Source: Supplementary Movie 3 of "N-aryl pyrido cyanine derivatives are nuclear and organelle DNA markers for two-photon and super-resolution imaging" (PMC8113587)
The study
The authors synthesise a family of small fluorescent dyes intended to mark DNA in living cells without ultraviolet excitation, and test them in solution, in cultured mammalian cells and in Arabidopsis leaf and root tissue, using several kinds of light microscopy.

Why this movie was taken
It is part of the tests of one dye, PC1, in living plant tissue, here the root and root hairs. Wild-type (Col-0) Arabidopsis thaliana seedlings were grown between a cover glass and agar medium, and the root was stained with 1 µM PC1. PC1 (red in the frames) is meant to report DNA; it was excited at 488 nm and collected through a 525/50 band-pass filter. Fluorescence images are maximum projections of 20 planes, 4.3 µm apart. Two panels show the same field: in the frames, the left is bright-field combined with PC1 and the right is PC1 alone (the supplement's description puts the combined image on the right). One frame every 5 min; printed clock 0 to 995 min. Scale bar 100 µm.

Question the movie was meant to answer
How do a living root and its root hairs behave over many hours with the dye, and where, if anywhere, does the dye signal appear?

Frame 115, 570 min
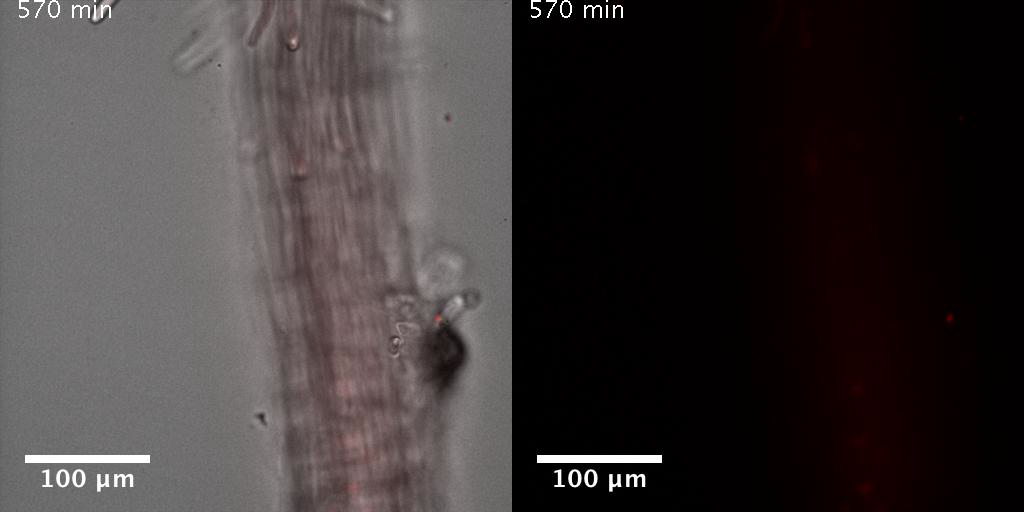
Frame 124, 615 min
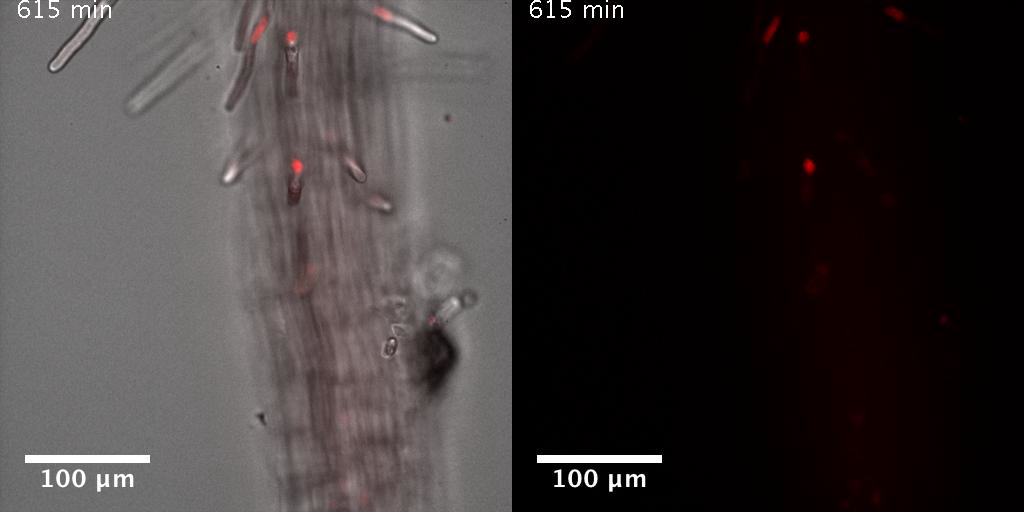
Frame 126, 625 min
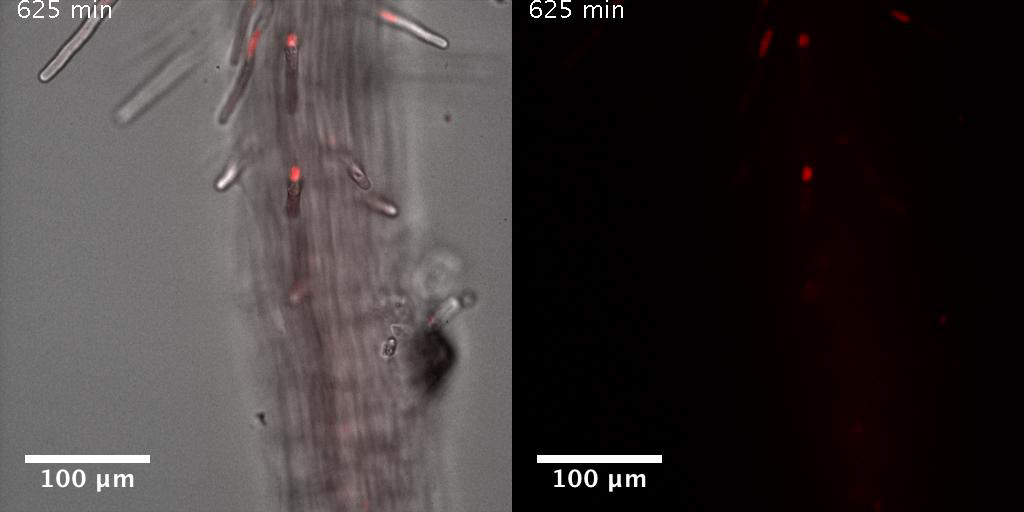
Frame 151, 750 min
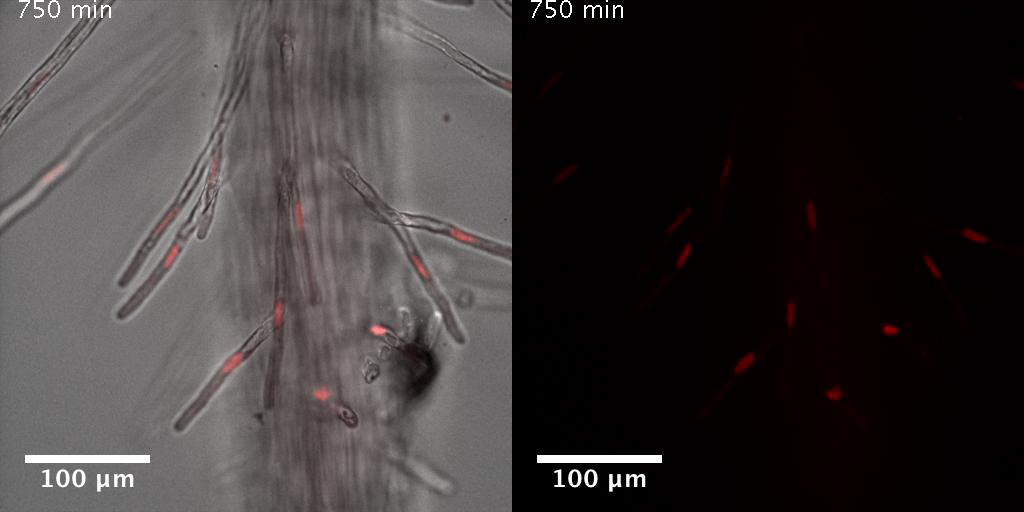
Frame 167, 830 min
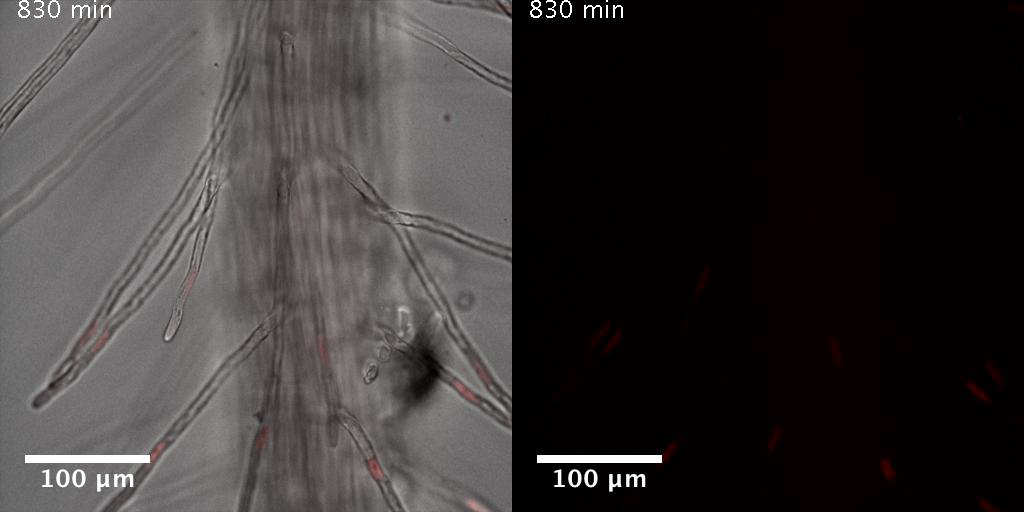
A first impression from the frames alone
Each hair nucleus switches on PC1 signal abruptly at a similar hair stage, after its tube has already formed. Seen: at least four hairs repeat one sequence at different clock times. The bulge or short tube is visible first with only faint PC1 signal. A compact basal spot then brightens within roughly 20-30 min: facing hair about 590 to 610 min, flank hairs about 625 to 650, next hair about 650 to 680, hairs near the debris about 710 to 735. The nucleus then becomes spindle-shaped, enters the tube and dims. Inference: the trigger follows hair stage, not exposure time. Candidates are dye entry through the new thin tip wall, nuclear movement out of a poorly imaged part of the cell, or a change in chromatin access or dye export. The projection spans about 82 µm (20 planes, 4.3 µm apart), so simple defocus of near-surface nuclei is a weaker explanation, though scattering and stack position still matter. If real, PC1 would report a change in hair-cell permeability or chromatin, not only DNA position.

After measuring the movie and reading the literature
Root-hair nuclei appear suddenly after the hair forms
In eight root hairs of one root, the nucleus goes from faint to bright within minutes after the hair has started to form, most likely because it moves to where the microscope can see it, although its depth was not measured.

A root-hair cell makes a bulge, the bulge becomes a tube, and the nucleus follows. Here each nucleus seems to be switched on partway through. What cannot be tested comes first: the projection hides depth, there is no second nuclear marker, and dye was not added at set times. The cause is therefore inferred.

The observation itself is real. In 8 of 8 hairs of one root, a bulge or tube is seen before a bright spot at its base. In 3 of 8 a single 5-min frame carries most of the rise, as in D, from 16 to 97 grey levels; others take longer, A about 40 min. Hairless root changes by at most 5-23 levels. It is not a jump of the whole stack, since neighbours light at different times and a debris nucleus shows no step. The stage is only loosely shared: the nucleus is about 15 to 41 µm from the tip at onset.

Does dye arrive, or does the nucleus? The tube's signal stays about flat in 7 of 8 hairs while the nucleus brightens, though that signal may be autofluorescence. In 3 of 8 the nucleus dims and recovers within minutes, unlike steady loading. Movement toward the hair speeds up at onset in 5 of 8, and brightening tends to accompany steps toward the tip (Spearman 0.45 over 108 pooled, non-independent steps). Against this, C and H do not speed up, G could not be measured, 5 of 8 show no reversal, and bright-field sharpness did not reveal a z-shift at B's flicker. I put nuclear movement into the well-imaged depth at about 70%. The reader listed it as one candidate; the suggestion that PC1 reports permeability or chromatin is not supported, but not excluded.

The source paper says only that hair nuclei are stained; Fig. 2, Supplementary Fig. 13 and Movies 4 and 5 show no hair-stage change. The movement is known: with a histone reporter, the nucleus goes to the inner membrane in 86% of cells and reaches the hair site after the bulge in 100 of 100 (PMC13596882). Entry into the tube after about 80 min in soft agar is in PMC11178823.

What remains is a caution for imaging: a moving stained nucleus can look like a nucleus turning on. A PC1/H2B ratio in raw planes would settle the rest.

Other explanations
1. Dye entry through tip wall or membrane, about 10%. Against: flat tube signal in 7 of 8, reversals in 3 of 8. For: tube signal may be autofluorescence, and DNA binding could brighten a nucleus without the cytosol changing.
2. Change in chromatin access, dye retention or export, about 8%. Against: one-frame jumps in 3 of 8, reversals in 3 of 8, and known nuclear movement at this stage. For: no independent nuclear marker; C and H show no speed change at onset.
3. Whole-stack focus or drift, about 5% as sole cause. Against: asynchronous onsets and no step in the debris nucleus. Slow root tilt may set the depth limit.
4. Display or compression, about 3%. Blocks are seen, but jumps of 70-100 levels exceed the 5-23 of the hairless control.
Other or mixed: about 4%.

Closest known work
Nearest: PMC13596882 (opened; 2026). Same species; the nucleus shifts to the inner membrane (86% of cells, N = 106), reaches the hair site only after the bulge (100 of 100), then follows the tip. Same order relative to the bulge. Differs: H2B-tdTomato, median plane, 15-min frames, no dye.
PMC11178823 (passages opened; 2024): nucleus enters the tube about 80 min after initiation in soft agar, SUN1-GFP. Same entry; about stiffness.
PMC8113587 (source, opened): staining only.
PMC3982112: review of nuclear movement, seen in search only.
Left as new: only that the known movement looks like a switch-on in a PC1 maximum projection, an imaging caution.

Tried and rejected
Global focus or exposure step: rejected. Bright-field sharpness as a z gauge: no usable change at B's flicker. Spot width as a defocus test: pre-onset spots too faint. Tracks at the ends of A, C, E and F, and G's automatic tracks, are not used. Speed rise as a universal rule: fails in C and H. G tube signal: contaminated by the nucleus. Searches for hair-specific DNA-dye uptake found nothing.

